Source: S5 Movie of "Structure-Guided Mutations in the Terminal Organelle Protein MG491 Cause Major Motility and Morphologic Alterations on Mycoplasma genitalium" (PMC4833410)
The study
The authors solved the crystal structure of MG491, a protein of the terminal organelle of the human pathogen Mycoplasma genitalium. The terminal organelle is a membrane protrusion involved in adhesion and gliding motility. From the structure they designed MG491 variants, put them into cells lacking the native gene, and compared motility and cell shape with the wild type.

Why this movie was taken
It shows strain mg491-F157A-F158A, in which two neighbouring phenylalanines in a loop between subunits are replaced by alanines. Cells grew overnight on a chamber slide and were filmed at 37°C and 5% CO2 on an inverted microscope. Cells appear dark on grey; no fluorescence is shown, although cells of this strain were also stained with the DNA dye Hoechst 33342 and imaged separately. Red and blue arrows are overlays marking individual very small cells that the authors sorted into two classes. Single panel; one image every 2 s for 2 min. Scale bar 5 µm.

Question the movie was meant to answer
Do cells of this strain, including the very small ones marked by arrows, move over the surface, and how?

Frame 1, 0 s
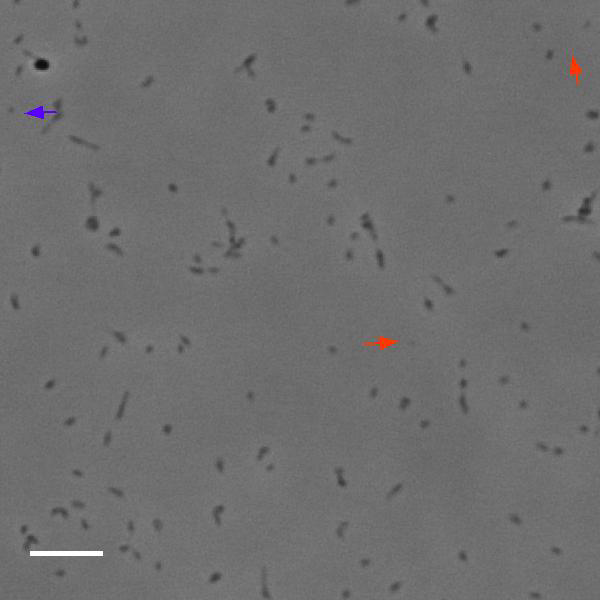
These are *Mycoplasma genitalium* cells, wall-less bacteria under a micrometre across that live attached to surfaces. Each normally carries a terminal organelle, a membrane protrusion with an internal cytoskeletal core, whose surface adhesins grip sialylated molecules. In the usual model, the organelle leads and pulls the cell body behind it, so gliding needs both a working motor and a firm mechanical link to the body. MG491 probably helps provide that link: in the relative *M. pneumoniae*, losing the homologous protein P41 lets organelles detach and glide off alone. The F157A-F158A change probably weakens contacts between MG491 subunits, and the movie tests whether cells still glide and whether very small bodies move independently.

At the start, the population is attached and well dispersed. Most cells are short ovoids or tapered rods, but some form filaments about 2 µm long, bent forms, or branched clusters and chains, suggesting incomplete separation or irregular shape. The arrowed bodies are far smaller and fainter than their neighbours and lie apart from them, as detached organelles or minicells would. Phase-like contrast cannot show whether they contain DNA, the organelles themselves are not resolved, and one frame cannot tell gliding cells from stationary ones.

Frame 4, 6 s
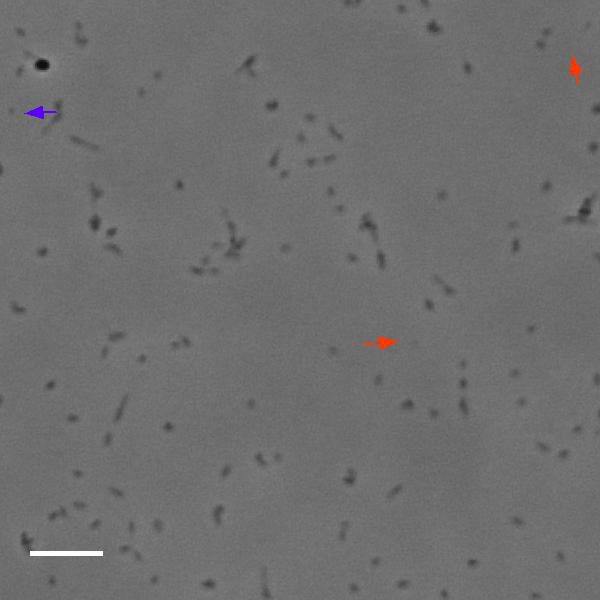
Many F157A-F158A cells are gliding, so the altered MG491 has not abolished motor function or the grip on the surface. Short single cells move in different directions while nearby cells stay fixed, which argues against flow or stage drift. One ovoid beside a nearly stationary faint body travels about 1 µm in 6 s, roughly 0.2 µm/s, and swings its long axis as it goes, as expected if its leading end steers along a curved path. Another cell glides up against a branched cluster.

One elongated body stretches, then resolves by 4 s into two bodies that move apart to about 1.5 µm. These could be daughters pulling themselves apart by gliding, or two touching cells parting; a detached organelle is less likely because the two are similar in size.

Most filaments, chains and clusters stay put, perhaps because several adhesion sites pull against one another. The arrowed tiny bodies barely shift, so independent gliding by them is not yet shown.

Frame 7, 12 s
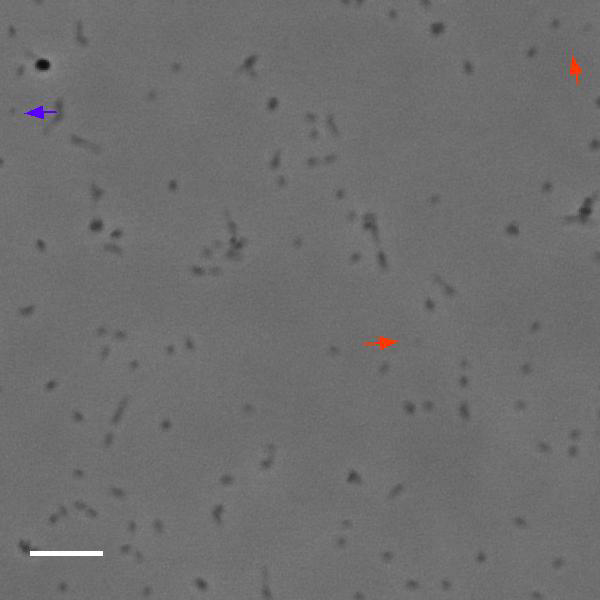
Single F157A-F158A cells keep gliding, so the mutant's motor and adhesive grip are sustained rather than producing one brief jump. One tapered cell advances about 1 µm in 6 s, near 0.2 µm/s, until it overlaps a faint, nearly stationary neighbour and the two read as one compact body. Another pair parts in opposite directions, from about 1 to 2.5 µm, which self-propulsion explains better than flow.

Two elongated bodies each resolve into two similar-sized parts by 10 s, ending about 1.3 µm apart. One of them had already shown two touching cells at the start, so there parting fits best. In mycoplasmas gliding can also help daughters separate, which remains possible for the other, though no connecting neck is resolved.

The long filaments and large branched clusters remain anchored. The central and uppermost arrowed bodies each shift about 0.2 µm, in line with their first small steps, and now lie 0.4 and 0.25 µm from where they began. The third stays within about 0.1 µm, as fixed cells do. These steps are real but too short to show gliding yet.

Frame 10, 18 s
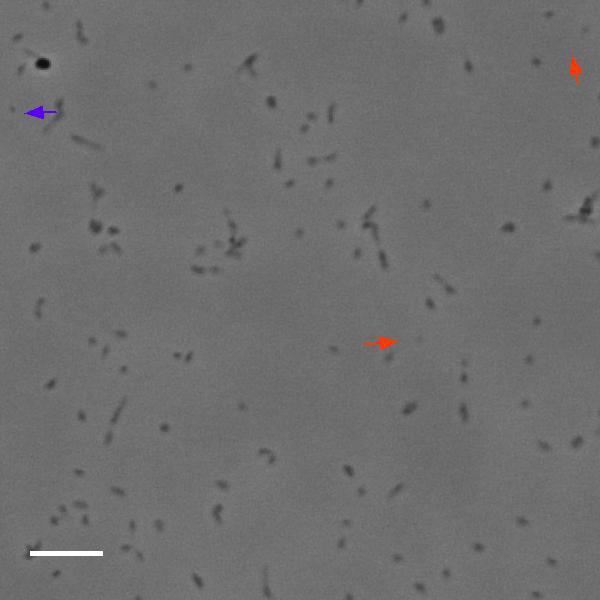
Gliding F157A-F158A cells are meeting as readily as they part, which weakens division as the default reading of the earlier separations. Two pairs that began about 1.2-1.3 µm apart close up into single elongated bodies by 18 s, while a compact body elsewhere opens from 14 s into two that end about 1.6 µm apart. Without a visible neck, this last case could be daughters separating or a chance contact ending.

Single cells still cover about 0.8-1 µm in 6 s, in differing directions, so motor and adhesion continue to work. Some contacts pivot rather than part: in one pair, a member swings around its nearly fixed partner. In a branched chain, the compact end unfolds into an outward-pointing arm while the rest stays anchored, probably because one member is pulling against attached neighbours.

Most long filaments hardly move. The central arrowed body again shifts only about 0.2 µm, but along a smooth path that has now carried it nearly 0.6 µm; the uppermost has crept almost 0.4 µm. The third body stays within 0.1 µm of its start, as fixed cells do, so slow self-propulsion by the other two is becoming plausible.

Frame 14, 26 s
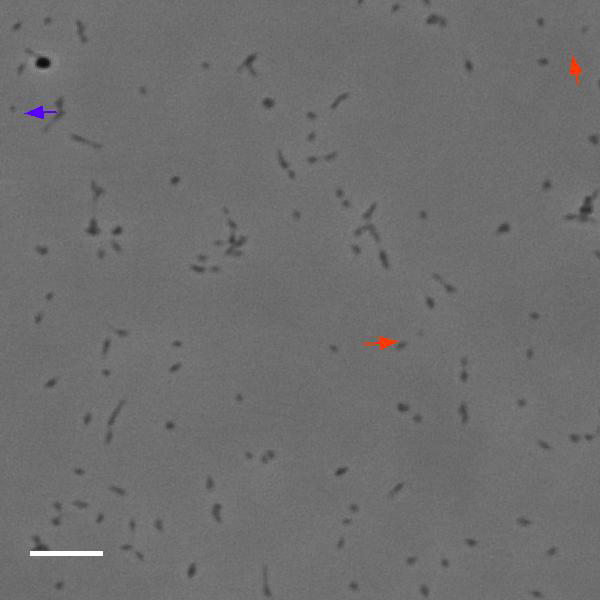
Gliding stays active, and its paths are often closed: several isolated short cells have by now completed a whole circle under 1 µm across in roughly 20-25 s. This is what a gripping organelle held at a fixed angle to the body would produce, and it keeps motile cells near home. Gliding is not restricted to short cells: a rod about 1.5 µm long swings its axis and advances roughly 1 µm in 8 s.

Two short cells converge from about 3 µm to under 1 µm apart, one travelling near 0.2 µm/s. Elsewhere a neighbouring pair touches at 20 s, rotates, then parts to about 1.6 µm, direct evidence that some separations are encounters ending. Other compact bodies also resolve into two similar-sized parts, which could be daughters or touching cells. A short cell comes up against the end of a rod, which tilts, while one arm of a branched chain opens outward as the rest holds its place.

The central arrowed body moves a further 0.4 µm along its smooth path and now lies about 0.9 µm from its start, its heading turning as it goes. No cell touches it, although a full-sized one is approaching, so it is probably gliding slowly. The uppermost body barely advances and the third stays in place.

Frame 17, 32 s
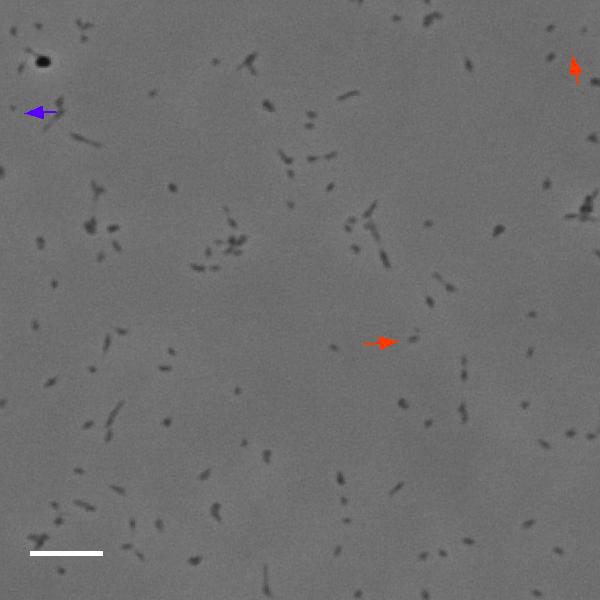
F157A-F158A cells keep exchanging partners by gliding. Two cells under 1 µm apart separate to about 2.7 µm, and one of them ends beside a branched cluster, so a single cell leaves one contact and joins another within 6 s. Elsewhere one cell closes from 1.4 to 0.7 µm on a nearly fixed neighbour, and a curving short cell meets a stationary rod end to end at 30 s; by 32 s the two read as one filament. Some filament-like bodies are therefore made by contact.

Gliding and turning are distinct here: one ovoid swings its long axis by roughly 90° with little net travel, probably because one end grips while the rest swings. A filament resolves into a three-part body, suggesting it was attached cells, at least partly, rather than one long cell.

A full-sized cell advances about 1 µm to within 0.7 µm of the central arrowed body, which shifts about 0.3 µm, and not along the cell's path. Pushing is therefore unlikely; the step exceeds jitter and continues a curve, so slow self-propulsion fits better than passive movement. The uppermost body moves little in these 6 s, and the third stays put.

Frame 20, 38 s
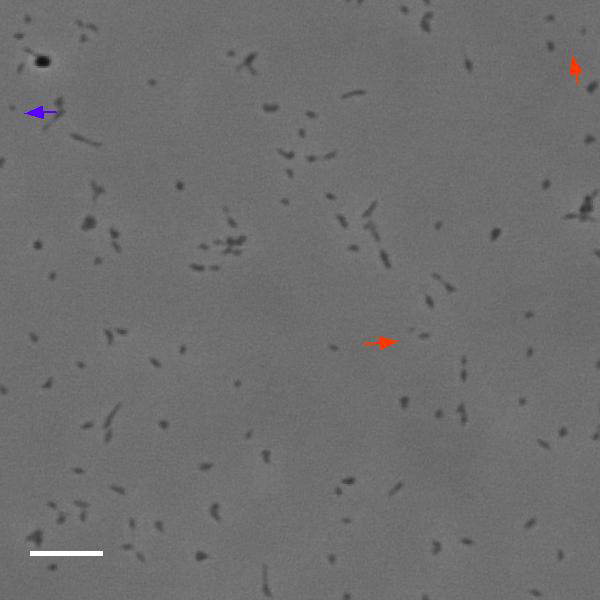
F157A-F158A cells keep gliding, and the central arrowed body gives a cleaner test. A full-sized cell moves past it by about 0.8 µm while the tiny body shifts about 0.4 µm the opposite way, so it is neither pushed nor towed along. The step continues its curved path, now turned back on itself, so slow gliding along an arc is the best reading. The uppermost body has crept about 0.5 µm in all; the third stays put.

Among full-sized cells, one advances about 1.2 µm toward a branched cluster. Two short cells close from 1.4 µm into one curved body, and another pair aligns into what looks like a single rod, while a third pair parts from about 1.2 to 2 µm. Body outline alone therefore cannot establish cell length or division.

The filament made at 30 s, when a short cell met a rod, bends by 34 s and then opens into two similar arms nearly at right angles. The rod holds still while the short cell swings round its end and begins to leave, so the bend is a hinge between two cells rather than the flexing of one. The longer filaments remain anchored.

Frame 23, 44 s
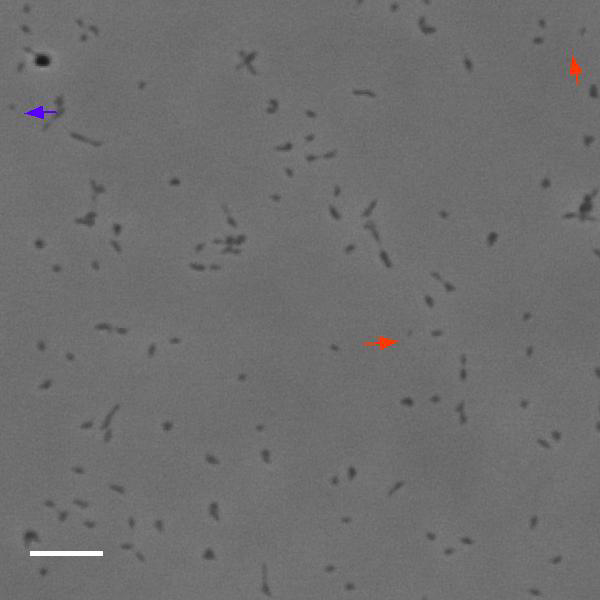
F157A-F158A cells keep gliding, and they are visibly steering and reshaping their contacts. Several singles travel about 0.8-1 µm in 6 s; two neighbouring ovoids each advance about 0.8 µm while swinging their long axes, one stepwise from frame to frame, as expected if a gripping leading end curves the path. A rod touching a short cell swings through a bent form until the two lie nearly end to end, probably using that contact as a pivot.

Aggregates both gain and lose members. A single cell glides into a small branched cluster and becomes one arm of an X. Elsewhere the curved body made when two cells met at 36-38 s opens again by 42 s, its parts ending about 1.6 µm apart, so here separation is parting and not division. Branched form can likewise arise by recruitment and need not mean failed division.

The full-sized cell beside the central arrowed body moves another 0.8 µm away, while the tiny body shifts about 0.25 µm along its arc, curving back toward its start. Its motion has changed heading rather than stopped, which supports slow gliding in a curve. The uppermost body hardly advances and the third stays put.

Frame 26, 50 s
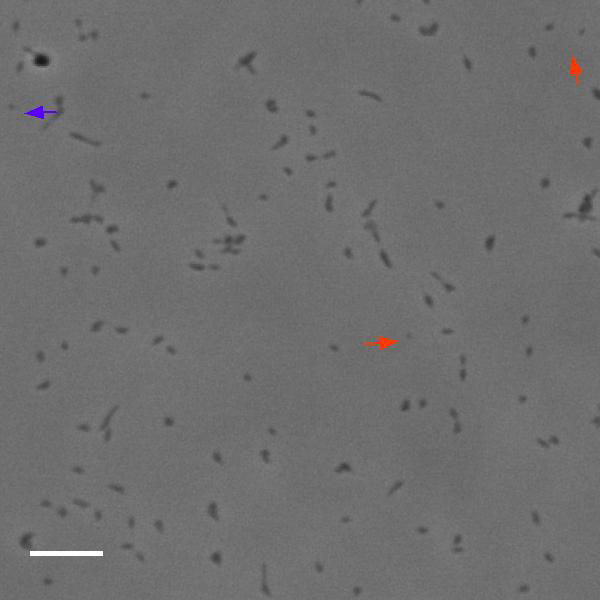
F157A-F158A cells keep converting gliding into contacts. A short cell and a larger neighbour, about 1.3 µm apart, touch by 48 s and form one bent body by 50 s. Another cell advances about 0.9 µm, steadily closing on its neighbour from roughly 2 to 1.2 µm. Because these approaches are directional over successive frames, active gliding fits better than jitter. One elongated two-part body instead opens into two clear cells, whether by division or by parting.

Attached groups also fold. The X-shaped cluster loses its open form as its arms swing together, while a compact cluster straightens into a chain of about three bodies; this probably reflects opposed pulling by members around shared contacts. A slender filament bends and creeps about 0.5 µm, so elongation slows gliding but need not abolish it.

The full-sized cell near the central arrowed body moves another 0.8 µm away, leaving the tiny body isolated, yet it still shifts 0.2-0.3 µm along the same curve and heads back toward its start. It therefore moves without a neighbour to drag it. The uppermost body has crept about 0.6 µm in all, and the third stays put.

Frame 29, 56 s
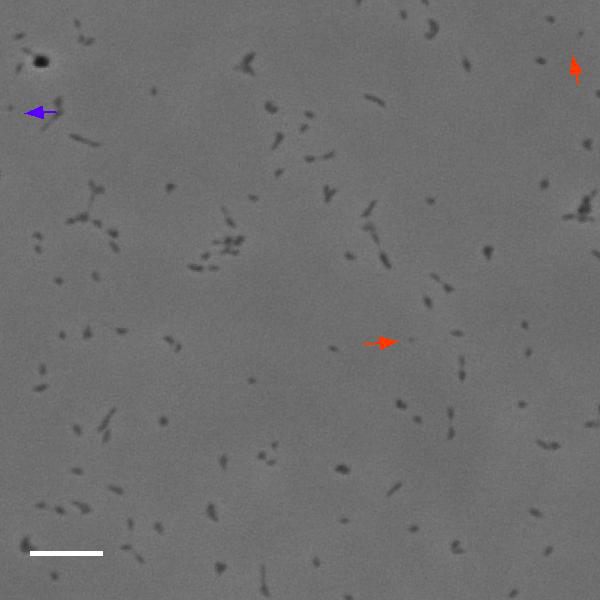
F157A-F158A cells keep gliding into and out of short-lived contacts, so the motor and adhesive grip remain active nearly a minute in. One short cell closes step by step on a rod about 1.4 µm away, and the two read as one long body at 54 s, then a bent one at 56 s. It is the same cell that met this rod at 30 s: it has gone round a circle and come back after about 24 s. Another pair goes from end-to-end to a V.

Two compact bodies instead each resolve into two small parts about 0.8-0.9 µm apart, and in one case a third cell glides up to make a trio. Division and parting of touching cells remain possible for these.

The crescent-shaped body turns by about 60° with little net travel, continuing a one-way rotation under way since about 20 s; a curved body circling on its own axis would look like this. In the branched chain, an end member separates from the rest; the long filaments stay anchored.

The central arrowed body shifts about 0.3 µm and comes back to within 0.25 µm of where it began, closing a loop nearly 1 µm across. Random jitter rarely draws such a path, so it is probably gliding in a circle, slowly. The uppermost body takes a clear step of about 0.16 µm; the third stays put.

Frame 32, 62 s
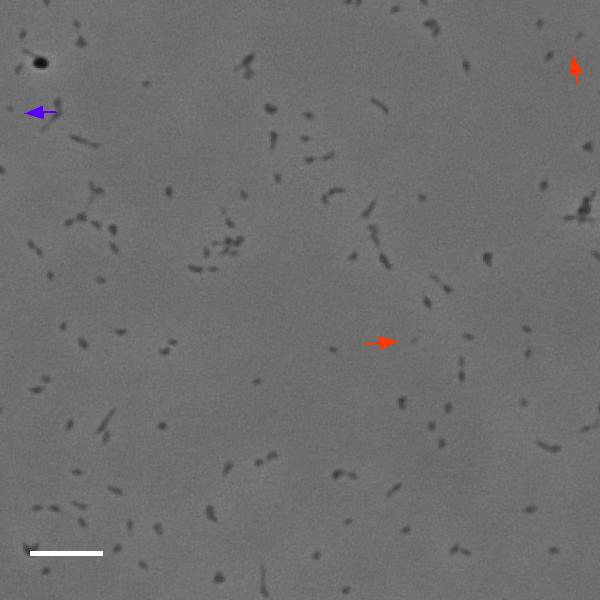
F157A-F158A cells keep gliding, and parting dominates this interval. The bent body made at 54 s, when a circling short cell met a rod, shows the sequence well: it splays by 58 s, becomes T-shaped at 60 s, and by 62 s is two cells about 1.2 µm apart. The rod keeps its place while the short cell swings round its end and glides off, so this is two cells parting, not division. Two other compact bodies also open into two-part forms.

Contacts are reoriented as well as broken. One pair compresses at 58 s, then reappears tilted the opposite way, probably as members pivot past each other, while a V opens into an arc. A single cell travels about 1.1 µm from a nearly fixed neighbour to a separating pair (from roughly 1.5 to 2.5 µm), whereas two members of the earlier trio close into a bent body.

Filaments mostly stay anchored. The central arrowed body, having closed one loop in about a minute, shifts another 0.24 µm and starts a second round in the same sense. The uppermost steps about 0.13 µm farther along its own heading, and the third does not move.

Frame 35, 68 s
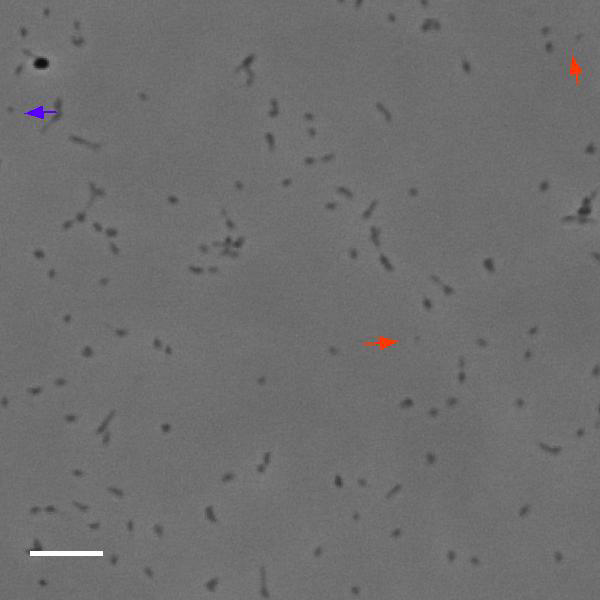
F157A-F158A cells keep gliding, and several loose pairs now come fully apart. The curved body that opened into an arc last interval splits into two cells about 1.3 µm apart, while two other pairs widen from roughly 0.8-1 to 1.6 µm. The arc had opened from a V made by contact, so release after pivoting is more plausible than division.

Another pair rotates by about 80° through a V at 66 s without separating, as if each cell glides past the other around their contact. Contacts also form: two singles close from about 2.3 to 1.1 µm, and an elongated two-part body contracts into one compact body, probably by overlap. The fastest clear single covers about 1.3 µm, near 0.2 µm/s.

One nearly stationary cell keeps a faint thin extension that has been there since the start, so it is a lasting process rather than a freshly drawn one, though too weak to identify.

The long filaments and large clusters hold. The central arrowed body shifts about 0.2 µm along its second round. The uppermost takes another step of about 0.14 µm and now lies 1 µm from its start, well beyond the 0.2 µm wobble of fixed cells, so it is creeping forward. The third stays put.

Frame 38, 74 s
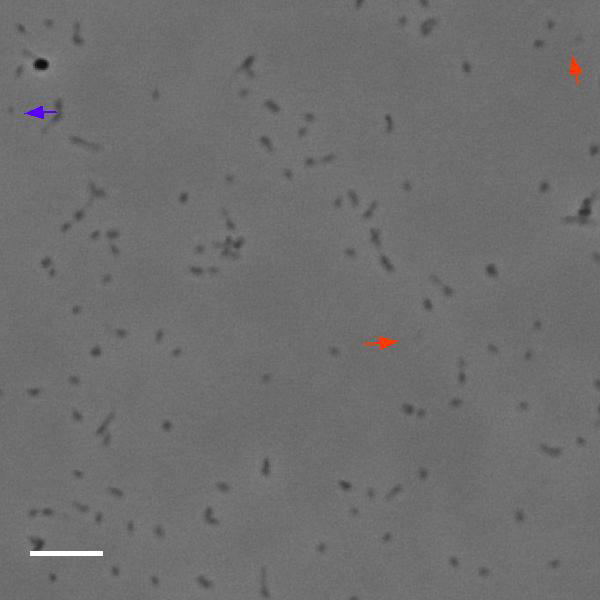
F157A-F158A cells keep gliding in directed steps, and the same movement both ends and creates contacts. One pair of short cells parts steadily from about 0.9 to 1.6 µm, each moving away in a different direction. An ovoid meanwhile closes just as steadily on a slower neighbour, from about 1.6 to 0.8 µm. Since the two pairs do opposite things at once, flow is a poor explanation. Another single covers roughly 0.9 µm at an angle to both, so each cell is probably pulled by its own leading end.

Aggregates also change members. A branched chain loses its lower end, and a single cell appears about 1 µm beyond it, probably that member gliding away. Elsewhere a two-part body compacts into one rod, and two separate cells meet as an L, so short rods and bent forms again arise by contact.

Long filaments and the largest clusters stay anchored. Focus softens here and the central arrowed body fades, but it shifts only about 0.2 µm and stays on its loop. The uppermost creeps on by about 0.15 µm, making nearly 0.6 µm over the last 24 s, its fastest stretch so far. The third does not move.

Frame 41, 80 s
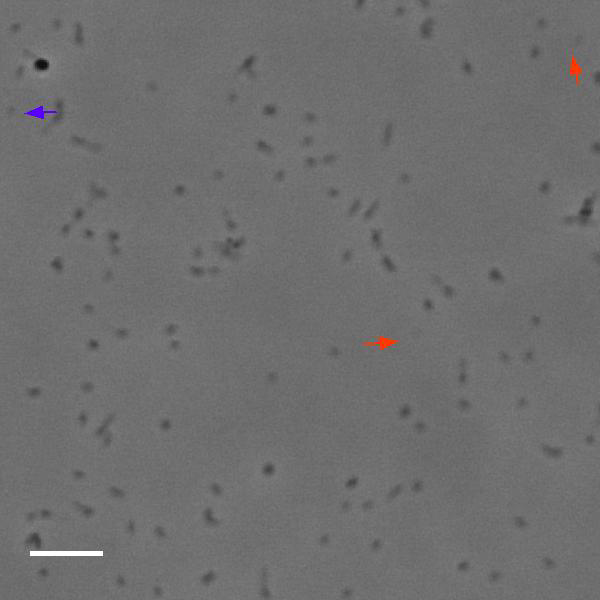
F157A-F158A cells keep gliding in several directions at once, which still argues for individual motors rather than flow. One cell advances about 0.9 µm along a steady path, closing on a slower neighbour from roughly 1.6 to 1.1 µm. Two other pairs part, from about 0.9 to 1.5 µm and from 1.1 to 1.7 µm. A closely spaced pair becomes a single compact body by 76 s, which then shifts while staying compact, so touching cells can travel or pivot together. The circling cell meets its stationary rod for a third time at 76-78 s, again about 24 s after the last visit.

Longer bodies also move. A bent rod straightens while creeping about 0.7 µm along its axis, as expected if a leading end pulls the rest behind it. Another rod swings until parallel to its nearly fixed neighbour. An upright two-cell body shortens over 76-78 s into a rounded one, probably as its cells overlap, though softer focus exaggerates this.

The large clusters and most filaments hold. The central arrowed body, barely visible in this blur, still shifts about 0.3 µm along its loop. The uppermost pauses, and the third stays put.

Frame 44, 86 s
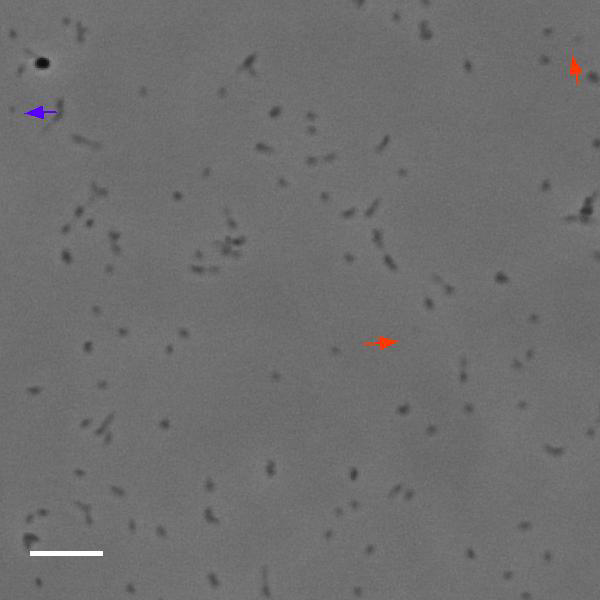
F157A-F158A cells keep gliding in individual directions, and the same motion again makes and breaks contacts. One member of a loose pair travels about 0.9 µm while its partner swings away, widening the gap from roughly 1.4 to 2.4 µm; a neighbouring cell elsewhere covers about 1.1 µm and closes on its nearly fixed partner from 1.7 to 1.1 µm.

Rods steer too: one of about 1.5 µm tilts from upright while shifting some 0.8 µm, probably following a gripping end. The rod that had come parallel to its neighbour now swings on by about 40°, so that alignment was a passing orientation, not a stable association. In the largest cluster, a member becomes distinct at the edge while the whole stays anchored, though sharper focus may contribute.

Two full-sized cells near the uppermost arrowed body move 0.7-0.9 µm while it barely shifts, making flow unlikely; its slow creep is paused. The central body, still faint, moves nearly 0.3 µm along the far side of its loop, and the third shifts about 0.1 µm, no more than fixed cells do.

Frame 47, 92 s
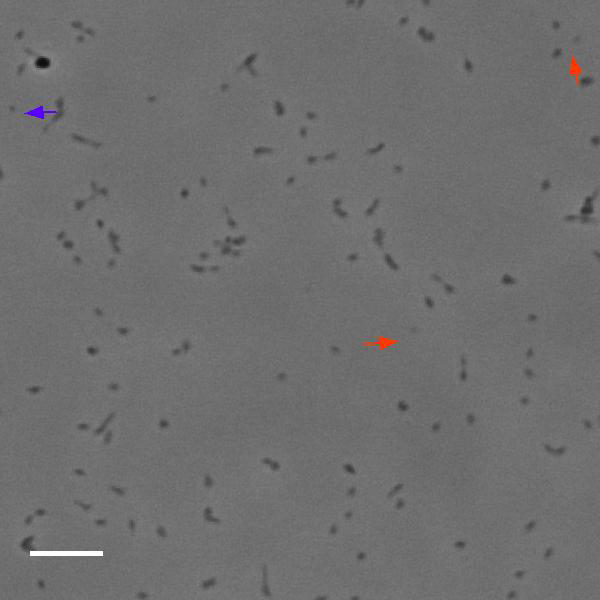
F157A-F158A cells keep trading partners by gliding, most clearly in a group of three. A compact body elongates at 88 s and resolves by 90 s into two cells, about 1.2 µm apart at 92 s. Its upper cell lies only about 0.8 µm from a third, which has glided toward it. The same body thus looks like division at one end and assembly at the other; but it was made at 74-76 s by two cells meeting, so parting is the better reading.

Contacts form and loosen elsewhere. Two singles close from about 1.5 to 0.8 µm, and two others about 2 µm apart meet as an L-shaped body. A branched chain loses its lower member, which ends about 1 µm away, and another cluster opens into three bodies. A two-lobed body swings from upright to nearly horizontal with little travel, again suggesting turning on the spot.

Filaments hold. The central arrowed body, clearer again, shifts only about 0.1 µm as it rounds the far side of its loop; the uppermost hardly moves while neighbours travel 0.7-1 µm, and the third does not shift.

